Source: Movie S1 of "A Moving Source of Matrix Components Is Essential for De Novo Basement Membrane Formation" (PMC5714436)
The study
The authors use live imaging and genetics in Drosophila embryos to ask how basement membrane, the thin matrix layer beneath epithelia, is first produced and assembled, and what migrating macrophages (hemocytes) contribute.

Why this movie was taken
It is part of the basic description of when matrix proteins are produced. Whole living embryos are filmed side by side in four labelled columns, four embryos per column at the start: Control (presumably embryos without GFP, showing autofluorescence only), Perl-GFP (Perlecan), Col IV-GFP (Collagen IV) and LanA-GFP (Laminin α). Grey level is green fluorescence: the tagged protein plus the embryo's own autofluorescence. Images appear to be widefield, from a fluorescence dissection microscope; dechorionated embryos lie in oil, glued to a coverslip. The printed clock runs from 0 to 992 min; the frame interval is not stated (about 4 min if evenly spaced). The paper measured fluorescence until hatching, so embryos may move or leave their places. The stage at 0 min is not stated; no scale bar in the frames.

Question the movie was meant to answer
Does the fluorescence of each tagged protein change during embryonic development, and if so, when, compared with the other columns?

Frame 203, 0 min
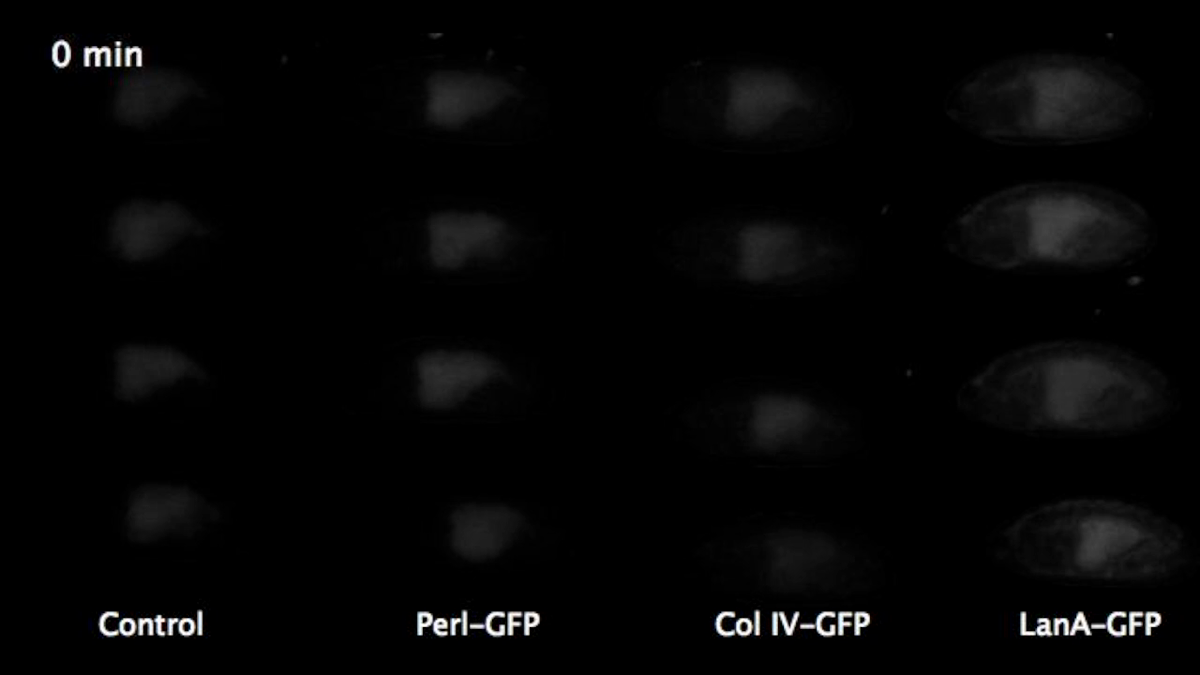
Each embryo is building its first basement membranes, the thin sheets of extracellular matrix that support epithelia, muscles, gut and nerve cord. Laminin, a secreted trimer containing the α chain tagged here, binds cell-surface receptors and can self-assemble into a network; Collagen IV adds a covalently crosslinked, tension-bearing scaffold, and Perlecan is a large heparan sulphate proteoglycan associated with both. In other work, migrating hemocytes are a major embryonic source of these proteins, although other tissues contribute. Whole-embryo fluorescence reports how much tagged protein has accumulated, the balance of production and loss, but not whether it is assembled into matrix.

At 0 min, the control embryos glow only from a central mass, which must be autofluorescence and is almost certainly yolk. The midgut is probably enclosing it as a single sac, with a blunt front and tapering rear, and the germ band has retracted; this suits about stage 14–15. Perlecan embryos look like controls, so any tagged protein there is hidden by the dark background. Collagen IV embryos already show a faint tissue haze around the yolk, just above the controls. Laminin α embryos are far ahead, with signal through the body and along the periphery in all four. Laminin therefore seems to have accumulated first, though different tags and expression levels prevent comparing absolute amounts between columns.

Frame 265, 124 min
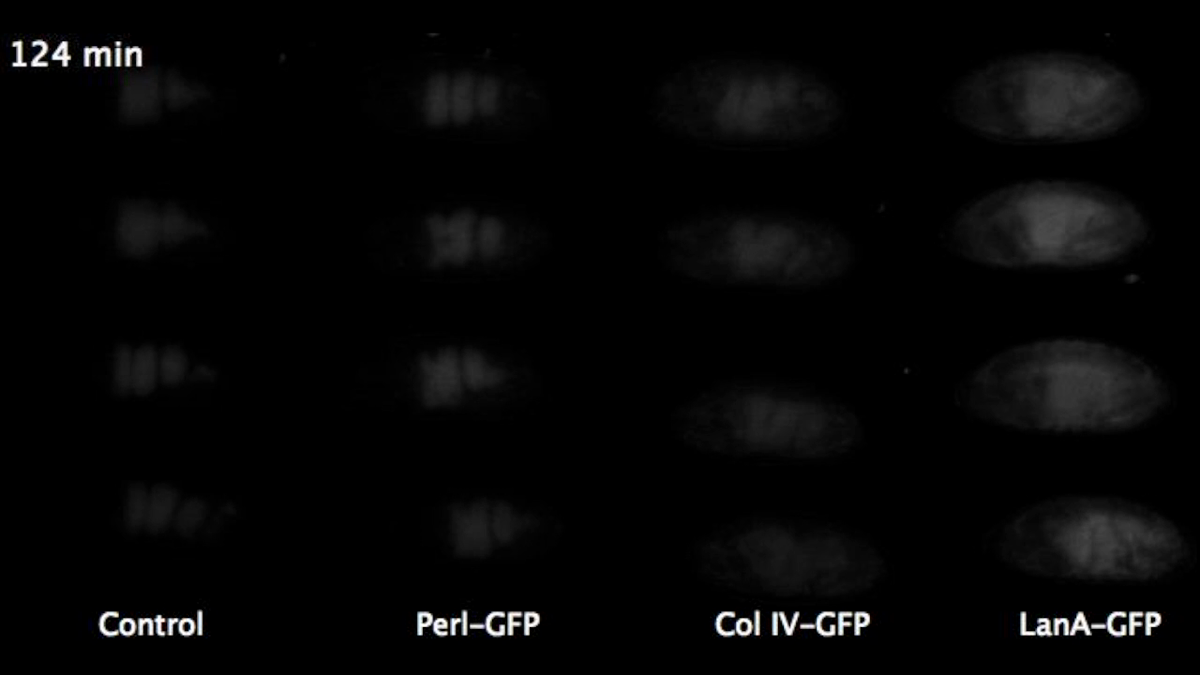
The embryos are dividing their midguts into chambers while Collagen IV begins to accumulate. The yolk lies inside the gut, so its autofluorescence shows the constrictions: the single mass splits first in two Perlecan embryos and the fourth Laminin α embryo by 44 min, then in others, reaching three or four blocks in some. In other work the first constriction forms at stage 15 and three divide the gut into four chambers at stage 16, with Wingless from the visceral mesoderm driving the middle one (PMC11977022). The embryos are therefore probably passing from stage 15 to 16.

Collagen IV signal spreads faintly through the body from about 60–90 min and roughly doubles in head and tail by 124 min, while control bodies stay dark; new secretion outpaces loss. Laminin α also keeps rising, by about a quarter in the head and two-fifths in the tail. Perlecan bodies remain close to background, so it appears to lag. Constrictions appear up to an hour or more apart between embryos, so small timing differences between columns need caution. Three of the four Laminin α embryos show no clear split yet, although tissue signal may hide one; their lead in signal is therefore unlikely to mean that they are simply older.

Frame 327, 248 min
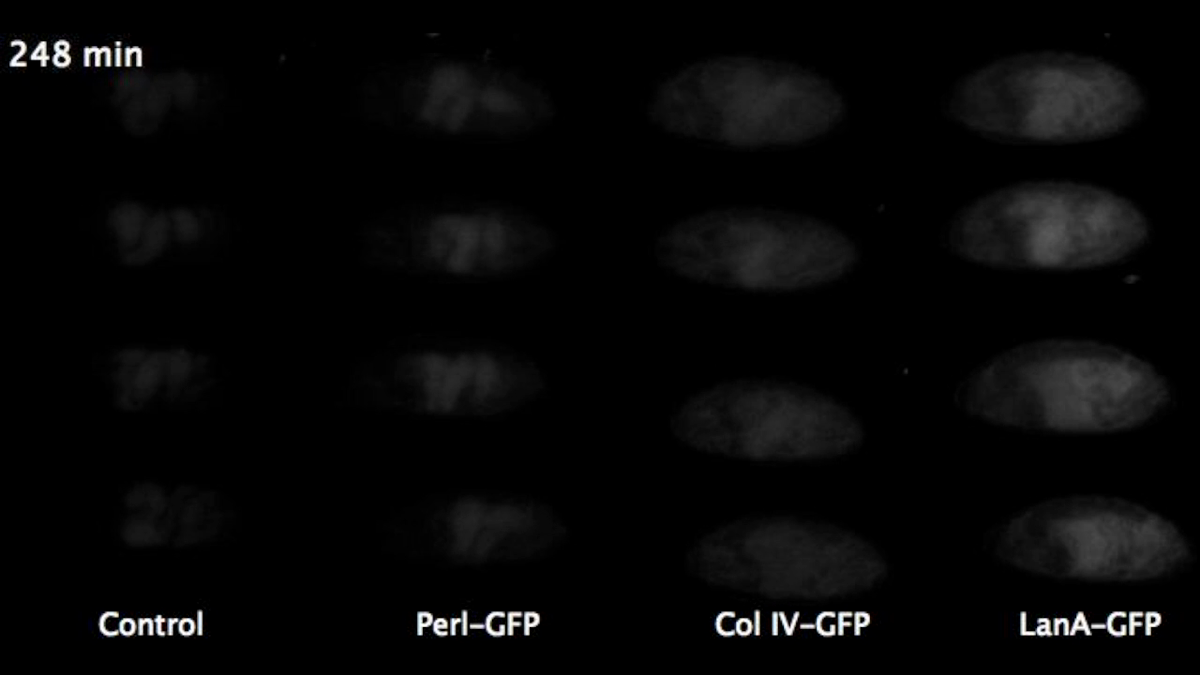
Over these two hours the embryos remodel their midguts from stacked chambers into bent, looping tubes while Collagen IV and Laminin α both keep accumulating. Yolk in the gut lumen again shows the shape: parallel blocks tilt from about 164–188 min and become curved lobes by 248 min, clearest in the controls. This fits gut elongation and coiling, probably late stage 16 into early 17, with visceral muscle likely helping.

Collagen IV roughly doubles in head and tail, fills whole bodies more evenly and nearly masks the yolk. Control bodies stay dark and their yolk dims slightly, so the gain must be tagged protein. Laminin α rises further, by about a fifth over the whole body and more in the tail; the head looks dark beside the bright gut, but it too is brighter than before. Its net production therefore continues. Perlecan starts to rise: between about 140 and 200 min its tissue signal leaves the baseline, and by 248 min tissue beyond the yolk is faintly visible, still far below Collagen IV. The display hides the weakest signal, so Perlecan could have begun somewhat earlier. The order so far is Laminin, Collagen IV, then Perlecan.

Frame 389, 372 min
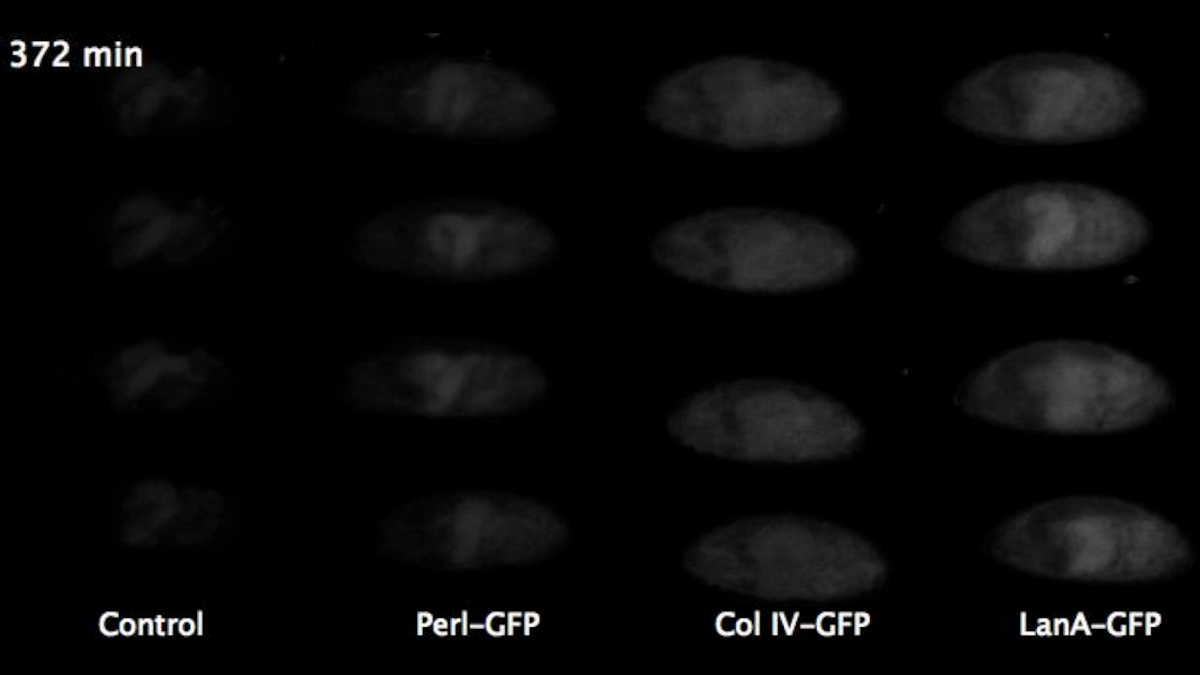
All three proteins are accumulating together, and Perlecan now does so in earnest. From about 308 min its embryos become visible as whole bodies, and by 372 min tissue in front of and behind the gut glows faintly in all four, about twice as bright as at 248 min. Control bodies stay dark and their total autofluorescence hardly changes, so it cannot explain the gain. Perlecan follows Collagen IV by roughly one to two hours, judged by when each leaves its baseline. In other work Perlecan needs Collagen IV to assemble (PMC10411871), so a later supply would suit a scaffold already partly built, though whole-body signal cannot show assembly.

Collagen IV rises faster than before, gaining about half over the whole body. A small darker area persists in the head, perhaps brain or pharynx, where cells are packed with little matrix between them. Laminin α also climbs, by about a third in the head but only about an eighth over the whole body, so its net accumulation is slowing without having stopped.

The midgut keeps coiling: control yolk lobes become oblique, narrower loops, consistent with stage 17.

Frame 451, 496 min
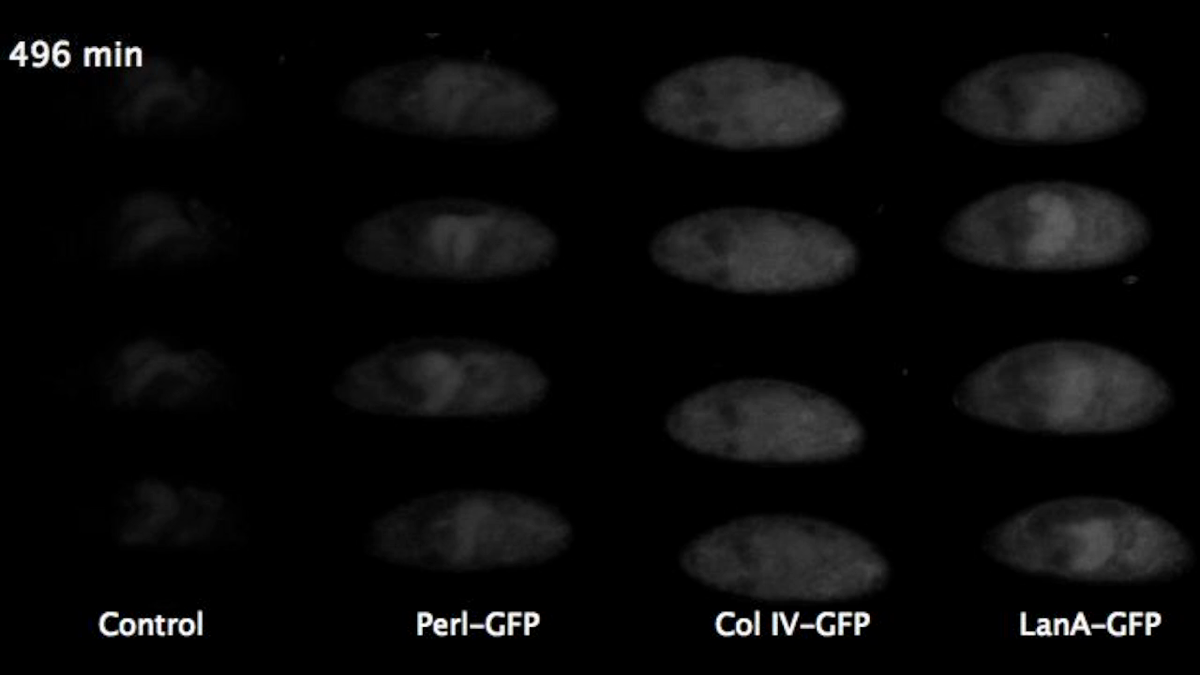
Matrix supply keeps building while its balance shifts: Collagen IV and Perlecan rise steeply as Laminin α gains only slowly. Perlecan embryos now show complete body outlines, with head and tail clearer in all four and head signal nearly doubled since 372 min. Control bodies stay dark and their total autofluorescence is almost unchanged, so Perlecan remains in net production, well below the Collagen IV signal.

Collagen IV gains well over a third and draws level with the Laminin α column in overall brightness, from far behind at the start; different tags mean this is not a comparison of amounts. Its signal becomes finely mottled, with dark patches standing out more sharply in the head. Matrix may be concentrating around organs and muscles while cell-dense tissue excludes it, but secreting hemocytes or fat body could also look mottled at this resolution.

Laminin α still rises, by about a quarter in the head but only about a tenth over the whole body, and the tail is almost level. Its production probably still exceeds loss, though by less than before; a broad fall is excluded. Control gut loops continue to change shape gradually, so the midgut is still being rearranged.

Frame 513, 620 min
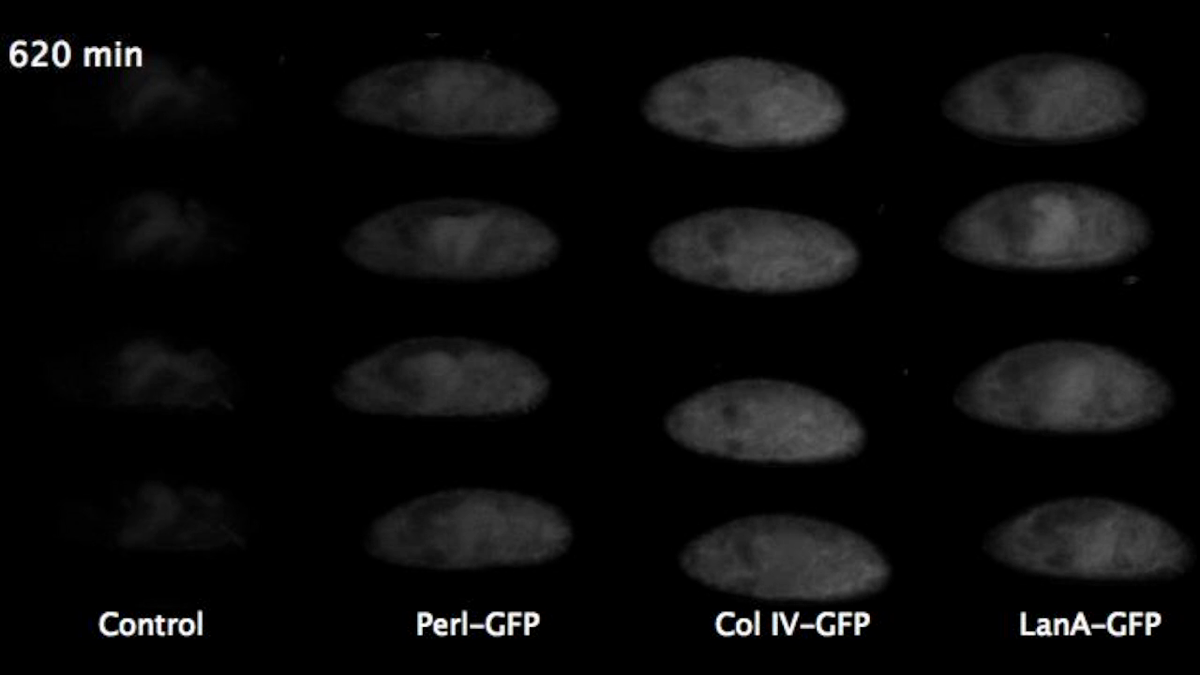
Collagen IV and Perlecan rise strongly in parallel, each gaining about a third over the whole body, while Laminin α rises more slowly. All four Perlecan bodies brighten from head to tail and the gut blocks lose contrast, because surrounding tissue signal rises. Control bodies remain much darker, though they brighten a little and show a faint belly line and tail from about 590 min, perhaps gut contents or maturing cuticle. Most of the Perlecan gain is therefore tagged protein.

Collagen IV passes Laminin α and becomes the brightest column. Its dark head patches persist but shift a little in shape, so they are more likely organs than gaps in supply. Laminin α gains about a seventh overall and more in the head, so net accumulation continues. Its gut contrast weakens as tissue brightens, especially in the fourth embryo; this is no sign of Laminin loss.

Gut outlines change again, becoming more irregular in the third and fourth controls. Muscle contractions, which begin as disorganised movements about 16 h after egg laying in other work (PMC11175612), could be moving the gut and its yolk, but the embryos stay in place and no hatching is visible.

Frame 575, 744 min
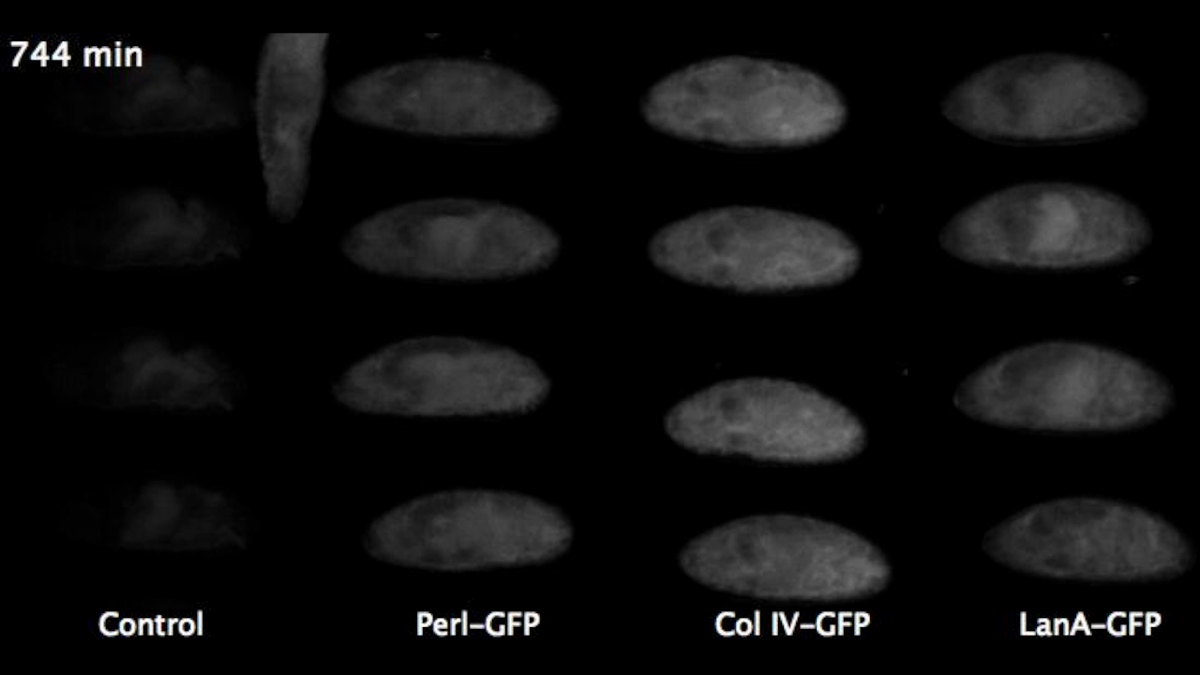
The embryos are nearing the end of embryogenesis: a long, tapered animal, almost certainly a hatched larva, crawls into view beside the first Perlecan embryo at 744 min. All sixteen embryos are still in place, so it must have hatched outside the field. It glows well above the controls, about as brightly as the Perlecan embryos and less than Collagen IV, so it probably carries a tagged matrix protein, but its genotype is unknown.

The remaining embryos are probably using their muscles before hatching. Collagen IV bodies change outline and their dark head patches shift, while the second Laminin α embryo is briefly notched around 724 min. This strengthens the earlier suggestion of muscle contraction moving the organs.

Perlecan and Collagen IV each gain about another sixth over the whole body, roughly half their rate in the previous two hours, so their net accumulation is slowing together. Collagen IV remains brightest and more coarsely mottled. Laminin α has stopped rising and stays level, with gut contrast nearly lost in the fourth embryo; its production and loss now look balanced. Control bodies also brighten slightly, most at the tail, so a small part of the gain elsewhere is autofluorescence.

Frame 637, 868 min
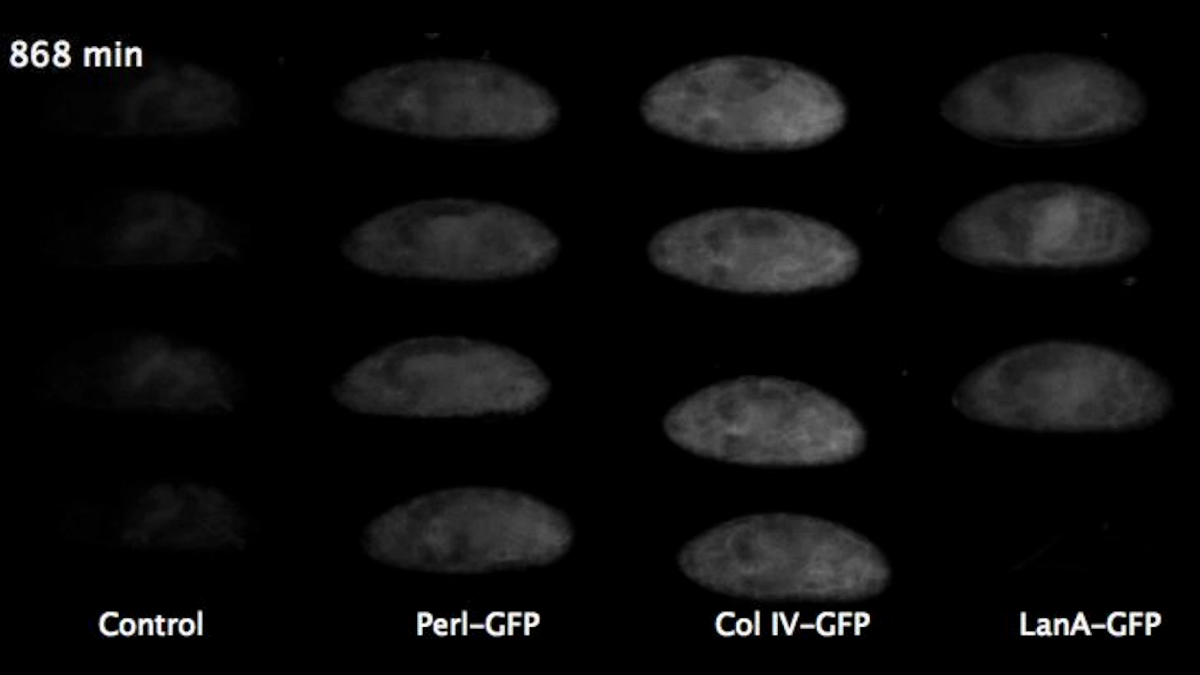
The first of the sixteen embryos hatches: the fourth Laminin α animal bulges forward and lengthens at 764 min, has its head end out at 768 min and is gone by 772 min, with only faint thin traces remaining, probably its empty vitelline membrane. The exit takes about eight minutes and fits the muscle contractions that push a larva out in other work. This embryo was among the first to constrict its midgut and the first in its column to lose gut contrast, so it was probably the most advanced there. The crawling larva seen at 744 min has left by 752 min.

Perlecan and Collagen IV now sit near a plateau: after a small dip shared by all columns, including controls, they return to about their earlier levels, so supply and loss are close to balanced. Laminin α instead falls by about a tenth in the remaining embryos and does not recover with the others, so its production has probably dropped below its loss. Faster bleaching of this column or thickening tissue cannot be excluded. Gut outlines in the controls and dark head patches in Collagen IV embryos keep shifting, so these animals are probably still moving inside their membranes.

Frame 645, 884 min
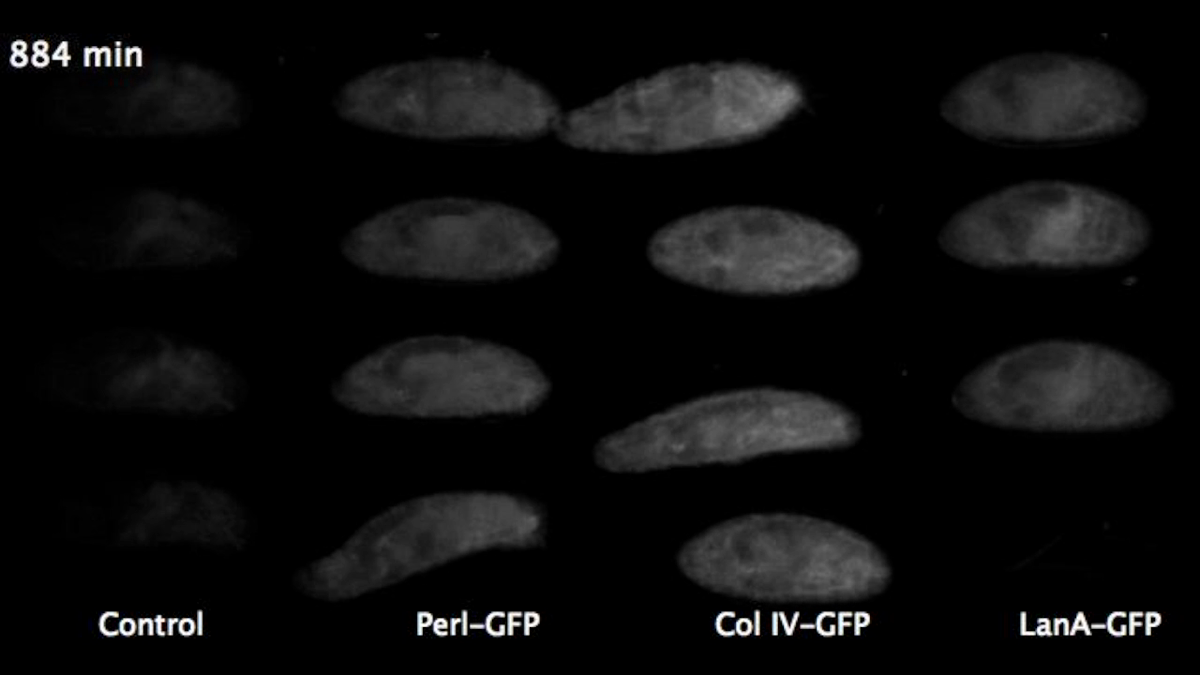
Three more animals are hatching within 16 minutes, with their stages of exit visible. The third Collagen IV animal pushes its head end out by 876 min, with a narrow neck between head and trunk, probably where it squeezes through a tear in the vitelline membrane. By 884 min its body is long and slender, about a third longer than in the egg, with the tail still near its old place. The first Collagen IV and fourth Perlecan animals have also lengthened headfirst by then. Coordinated body-wall muscle contraction probably drives this, stretching and narrowing a larva that the membrane had held short and wide.

The tagged proteins leave with the animals at about the same brightness, so the signal belongs to their tissues, not to fluid left in the egg. Stretching changes tissue thickness in the light path, so brightness differences from now on should not be read as production.

In the second Laminin α animal, the gut block changes shape and a dark area appears beside it, consistent with body movement before hatching. Controls and the other embryos show no clear change in level.

